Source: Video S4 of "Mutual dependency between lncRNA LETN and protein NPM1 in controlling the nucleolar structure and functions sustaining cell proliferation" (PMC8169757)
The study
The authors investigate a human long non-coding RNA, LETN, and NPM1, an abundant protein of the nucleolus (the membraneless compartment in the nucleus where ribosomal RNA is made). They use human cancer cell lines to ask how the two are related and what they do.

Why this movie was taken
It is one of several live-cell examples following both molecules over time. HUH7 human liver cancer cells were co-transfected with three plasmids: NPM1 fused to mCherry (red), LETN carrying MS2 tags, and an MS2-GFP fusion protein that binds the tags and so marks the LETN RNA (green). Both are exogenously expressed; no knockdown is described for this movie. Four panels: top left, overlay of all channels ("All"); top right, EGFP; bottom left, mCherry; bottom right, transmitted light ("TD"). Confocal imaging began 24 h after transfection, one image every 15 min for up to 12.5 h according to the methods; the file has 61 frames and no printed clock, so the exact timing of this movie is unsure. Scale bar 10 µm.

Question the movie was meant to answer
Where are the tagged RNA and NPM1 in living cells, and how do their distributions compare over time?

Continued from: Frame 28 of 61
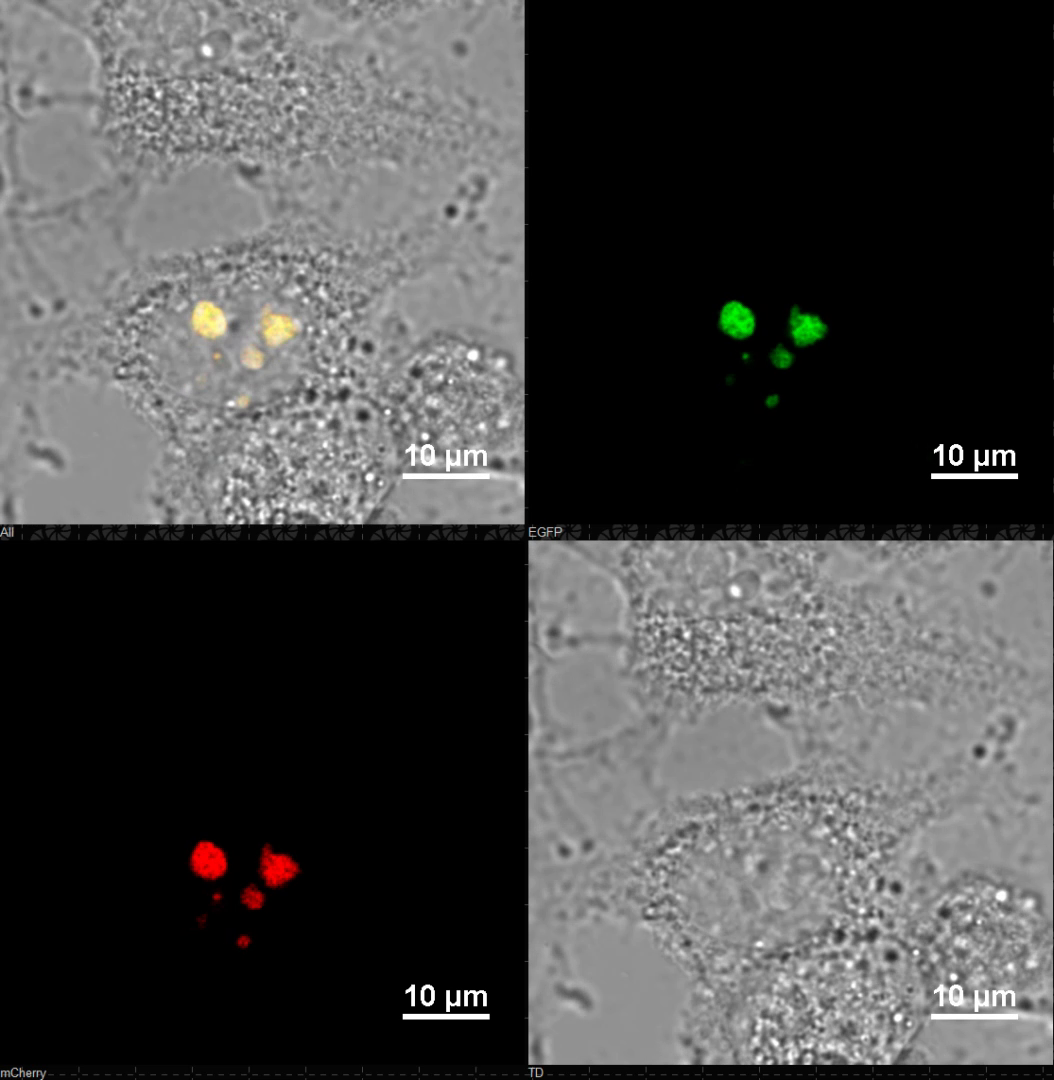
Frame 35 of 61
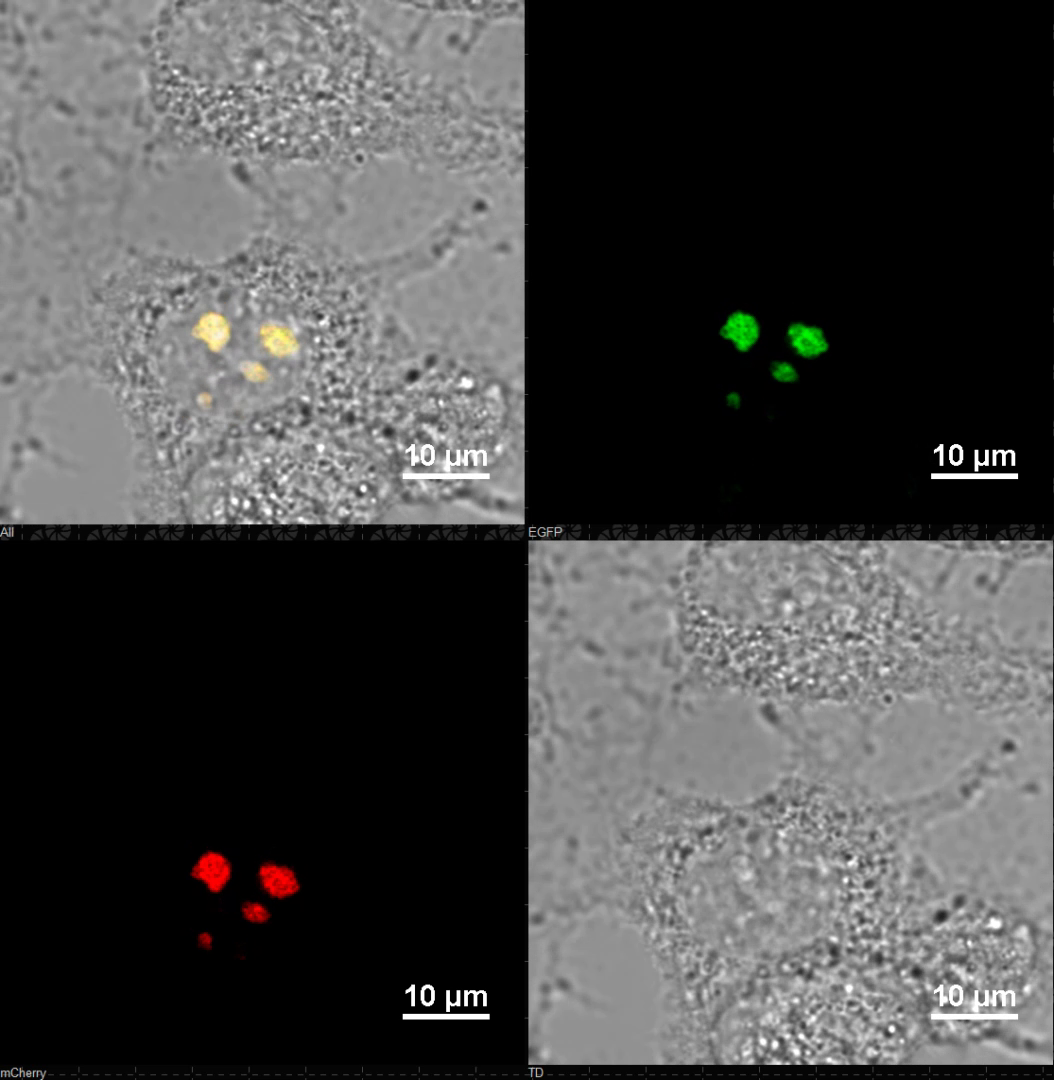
The nucleus continues to shift and probably tilt or deform, moving its nucleoli toward the crowded neighbour by unequal amounts. Over probably about 105 minutes, the largest and once-faint bodies travel roughly 1.3 to 1.4 µm, the middle one about 1.7 µm and a small one on the trailing side about 2.3 µm. The two big bodies end about 5% closer and stop enlarging. The cell's granular cytoplasm also extends further along that neighbour, so the whole cell is probably reshaping.

The once-faint nucleolus keeps its projection for about an hour, then loses it within a single 15-minute step, leaving a compact oval, while the largest becomes more angular. Surface tension could in principle absorb a lobe, but merged nucleoli in other human cells take hours to round up [PMC6879204]. The middle body brightens in the same step, so a lobe or overlapping body leaving the focal plane fits better.

One tiny nucleolus vanishes early and another small one fades almost completely, while a third dims, returns and brightens. The middle one also recovers, weakening the case for disassembly. NPM1 and LETN follow each change together, with no separation of the two and no clear fusion or splitting.

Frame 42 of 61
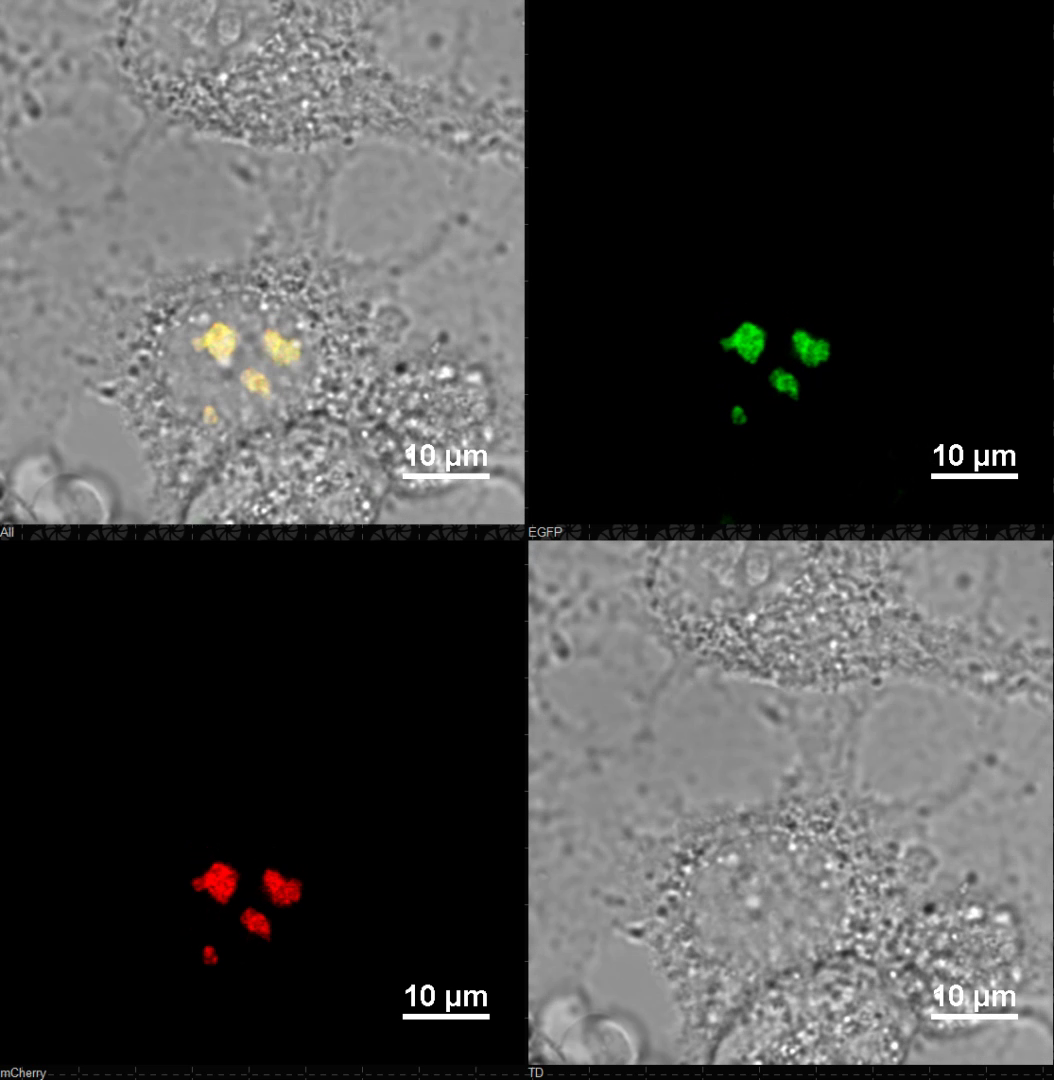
The nucleoli now present more lobed, uneven outlines while the nucleus carries them further toward the crowded neighbour. Over probably about 105 minutes they move unequally, by roughly 0.9 to 1.8 µm, with the small trailing one travelling farthest, so the nucleus is still tilting or deforming.

By about midway, the large nucleolus on the trailing side shows a projection pointing away from the others, and the other large one becomes notched, almost two-lobed. The middle one lengthens and enlarges, and the small one looks clearer. These shapes last to the end, so they are not flicker. Surface tension should round a free liquid body, but chromatin anchored at the nucleolar surface keeps nucleoli irregular in other human cells [PMC13144362] and could preserve real lobes here. Tilting lobed bodies through the optical section would look similar. The notch is not a completed split. LETN and NPM1 share each contour, so they remain together even as the shapes change.

The cell's trailing border draws in. In the last half hour or so, large, smooth, rounded protrusions about 7 µm across, probably blebs of another cell, push into the clear space beside that border and begin to refill it.

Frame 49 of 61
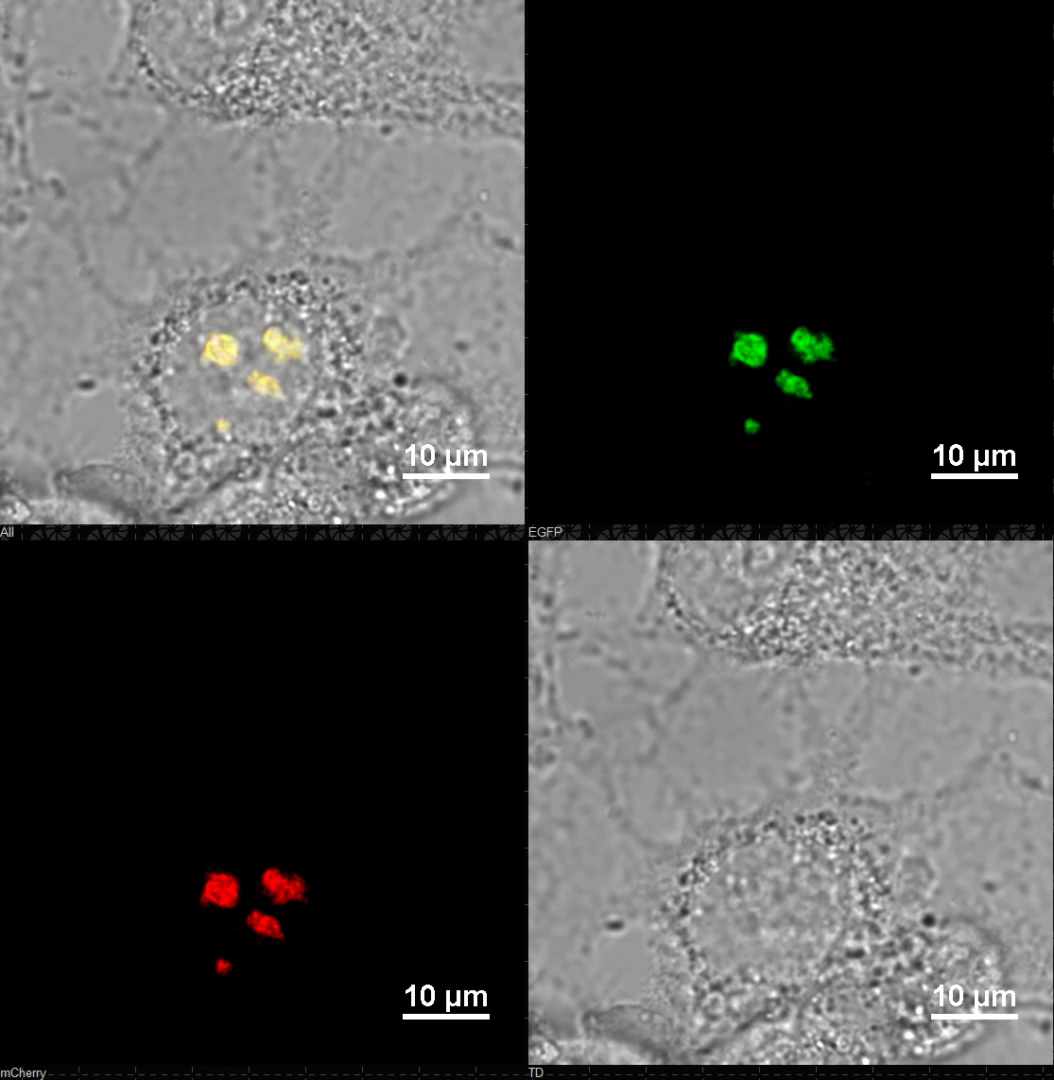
The nucleus turns again, swinging its four nucleoli round together, probably through cytoskeletal forces on its envelope. Over probably about 105 minutes the lines joining them all rotate the same way by roughly 8 to 11°, the largest sustained turn so far, while spacings change by only a few percent. Travel is unequal: the small trailing body moves about 2 µm, while the notched one hardly moves.

The cell's surroundings change at the same time. On the trailing side the incoming cell's rounded blebs flatten into a thin sheet with a sharp edge, which advances into the clear space and reaches this cell's border. The crowded neighbour loses its rounded outline and seems to flatten. Either could alter the pressure on this cell, although no force is measured.

The large trailing nucleolus gradually loses its projection and becomes a compact, rounder body. Surface tension could have drawn the lobe in, or rotation could have carried it out of focus. Next to it the notched nucleolus becomes more clearly two-lobed, with one lobe ragged and drawn into a short tail, which argues against rounding throughout the nucleus. The lobes still touch, so fission is not shown. LETN and NPM1 follow every contour together, and both remain uneven inside the large bodies.

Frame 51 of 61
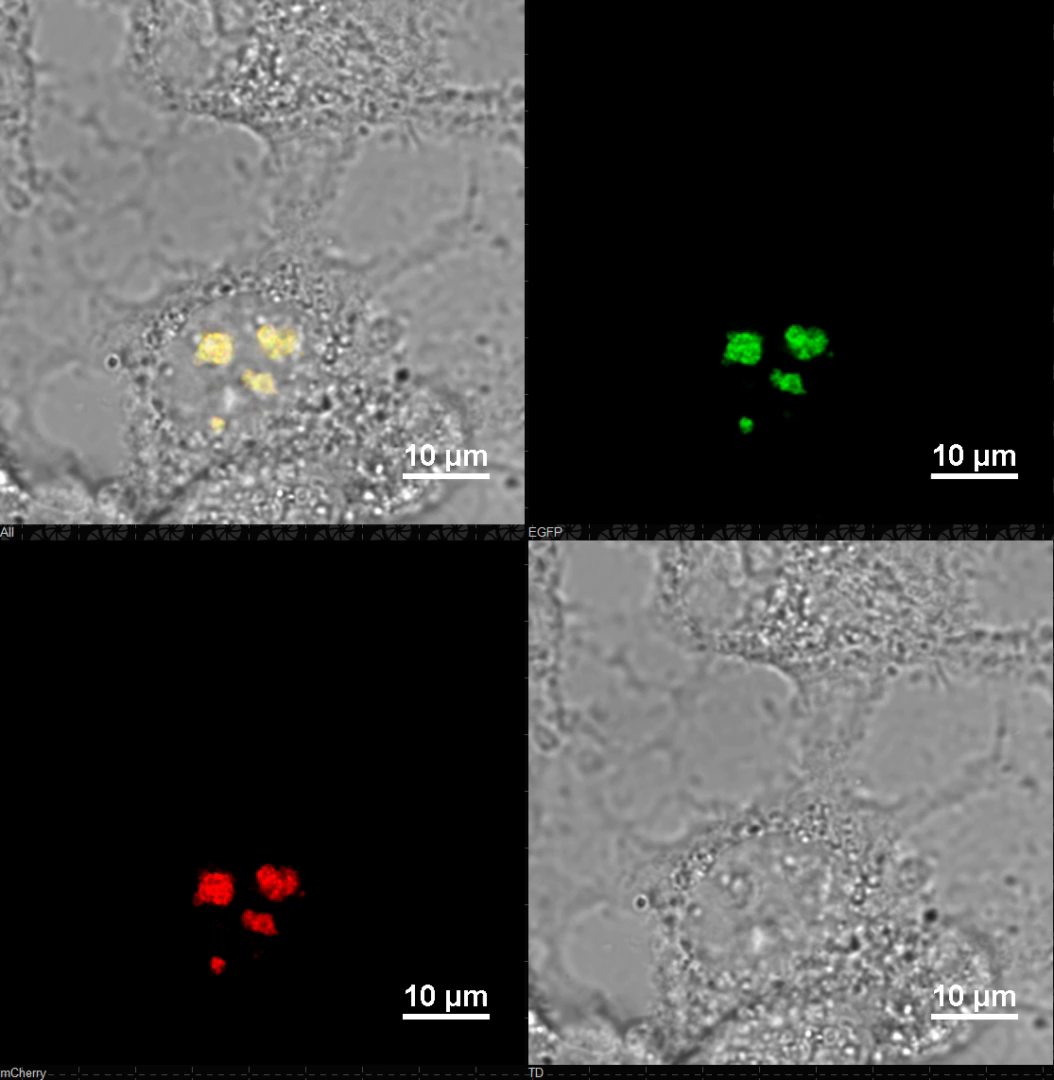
The nucleus shifts with little further turning, carrying its four nucleoli together by roughly 0.7 to 0.8 µm over probably about 30 minutes. It now moves sideways, back toward the side that had been trailing, so its motion is not steadily directed. Granules of the crowded neighbour shift the same way, while thin strands in the gap stay put. The cells are therefore probably moving together as a group, rather than this nucleus leaving its neighbour. The border of the neighbour across the gap draws into a point that meets a granular strand reaching from this cell, perhaps a contact or process under tension.

The large trailing nucleolus becomes squarer, with a ragged corner, which weakens the idea that surface tension was rounding it. The notched one looks fuller, its lobes still joined, and a tiny NPM1- and LETN-positive speck sits where its short tail had been. The tail could have pinched off a droplet, but a connection outside the focal plane is equally possible. Nucleolar outlines also sharpen in transmitted light, favouring a focus or tilt change. LETN and NPM1 still coincide, even in the speck.

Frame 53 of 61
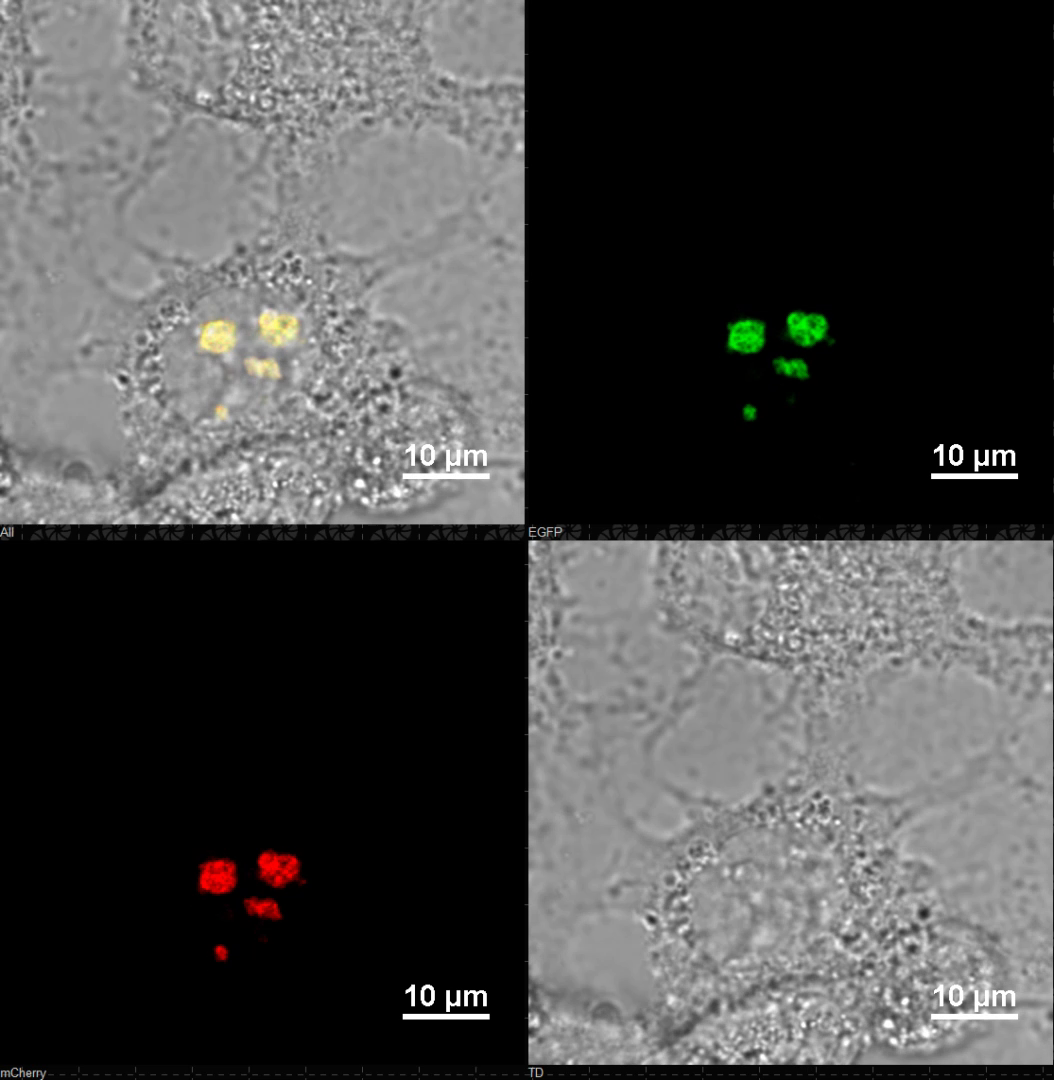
The nucleus moves toward the neighbour across the gap, carrying its four nucleoli by roughly 1.4 to 1.7 µm over probably about 30 minutes with little turning. Granules of the crowded neighbour behind it follow by a similar amount, so the nucleus is not leaving that cell: the two probably advance together, by shared traction or because one pulls or pushes the other. The two large bodies make nearly all of this move in the first half, while the middle and smallest continue a little further, so slight tilt or deformation probably continues.

The large trailing nucleolus loses its ragged corner and looks more compact, while the notched one stays lobed. Both now show clearer rounded gaps, bordered by LETN and NPM1 alike. These fit regions excluding the granular component, such as fibrillar centres with their surrounding layer, or vacuoles; sharper focus probably revealed them rather than new cavities forming. The middle body dims and becomes uneven in both markers, also compatible with refocusing.

The tiny speck keeps nearly the same offset from the notched nucleolus, arguing against a freely drifting droplet; an unseen connection or confinement by chromatin could hold it. LETN and NPM1 remain together throughout.

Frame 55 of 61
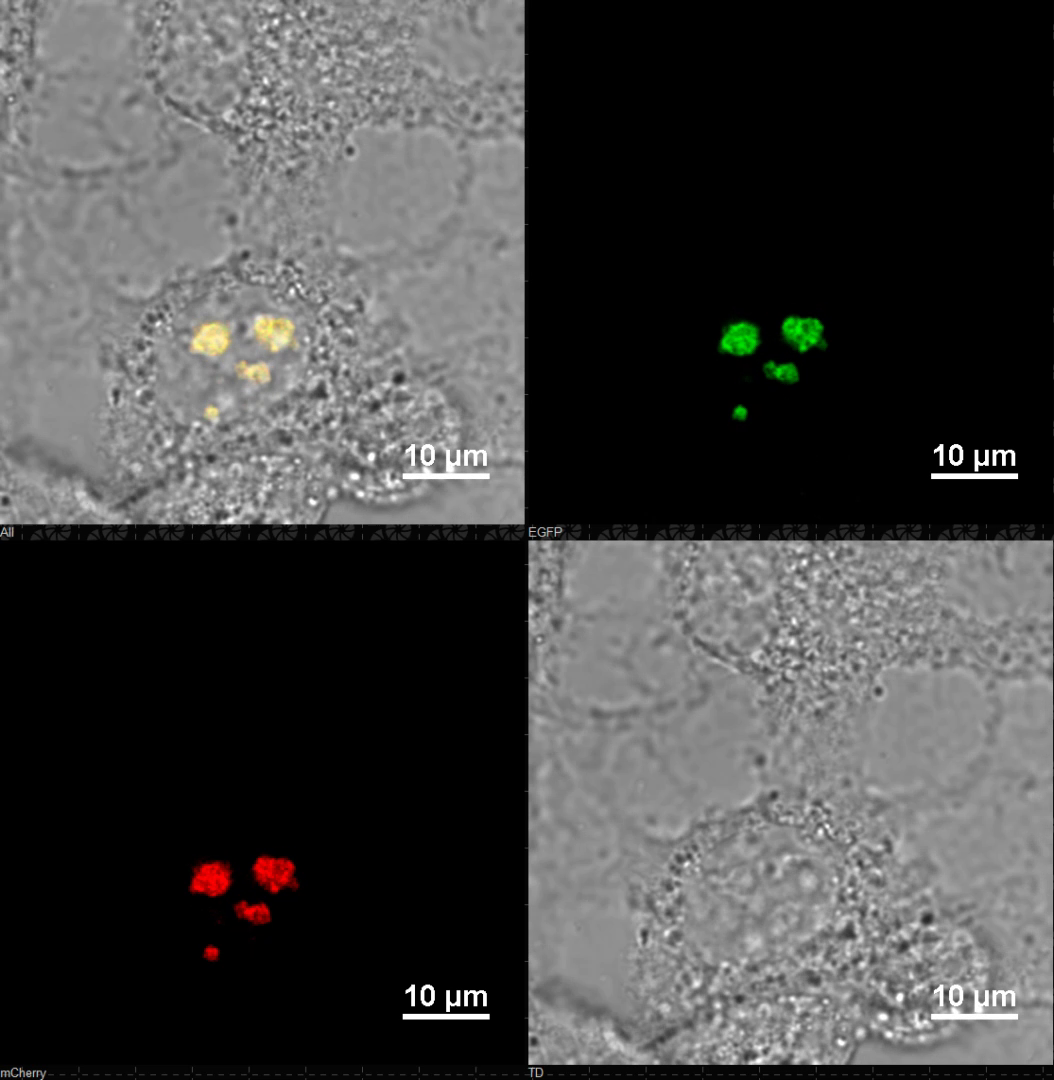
The neighbour across the gap sends its granular cytoplasm toward this cell: the dense front advances by about 4 µm over probably about 30 minutes, filling and broadening the strand between them. This looks like the cell body extending rather than a few vesicles moving, although its membranes cannot be resolved.

The nucleus of this cell moves mainly sideways and then slightly back toward the crowded neighbour. It carries the two large nucleoli by roughly 0.7 to 0.8 µm and the middle and smallest by about 1.1 to 1.2 µm. Most lines joining them turn the same way by about 2 to 4°, now reversing the direction of the earlier, larger turn.

The tiny LETN- and NPM1-positive speck now appears as a small lobe joined to the notched nucleolus, after looking larger and closer midway. It barely changes its offset while the gap fills in, so a connection coming into focus is likelier than a shed droplet. Fusion of a neighbouring droplet would look similar at this resolution. Rounded gaps in the large bodies blur again and the middle body gains a small side lobe, in both markers, supporting a changing optical section rather than cavities closing. LETN and NPM1 still coincide.

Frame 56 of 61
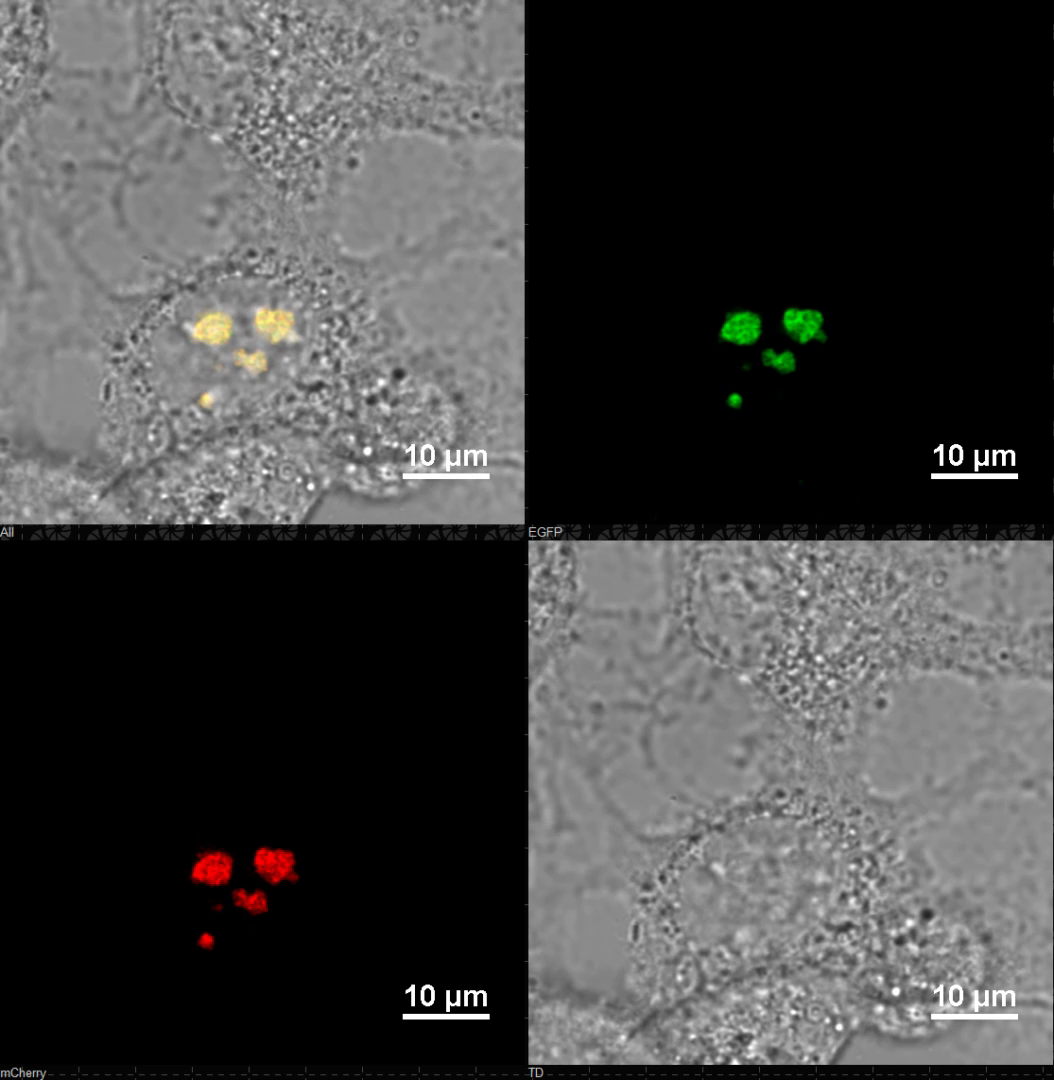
This cell and the neighbour across the gap move toward each other. The nucleus takes a quick step in that direction while turning slightly, carrying its nucleoli with it over probably about 15 minutes. The two large bodies travel roughly 1.0 to 1.2 µm and the middle and smallest about 1.3 to 1.6 µm, while the lines joining them to the large trailing one all turn the same way by about 2 to 5°.

Granules of the crowded neighbours behind it shift the same way, whereas the facing cell's granular front pushes further into the strand from the opposite side. Opposite motion on the two sides rules out stage drift and suggests that the cells are being drawn together, perhaps by traction through their contact; no force is measured.

The middle nucleolus becomes more lobed, and a tiny body appears more clearly beside it in both markers. A faint NPM1 trace was already there, so a body coming into focus is likelier than new assembly or budding. The small lobe stays attached to the notched nucleolus, supporting a lasting connection. LETN and NPM1 still coincide everywhere.

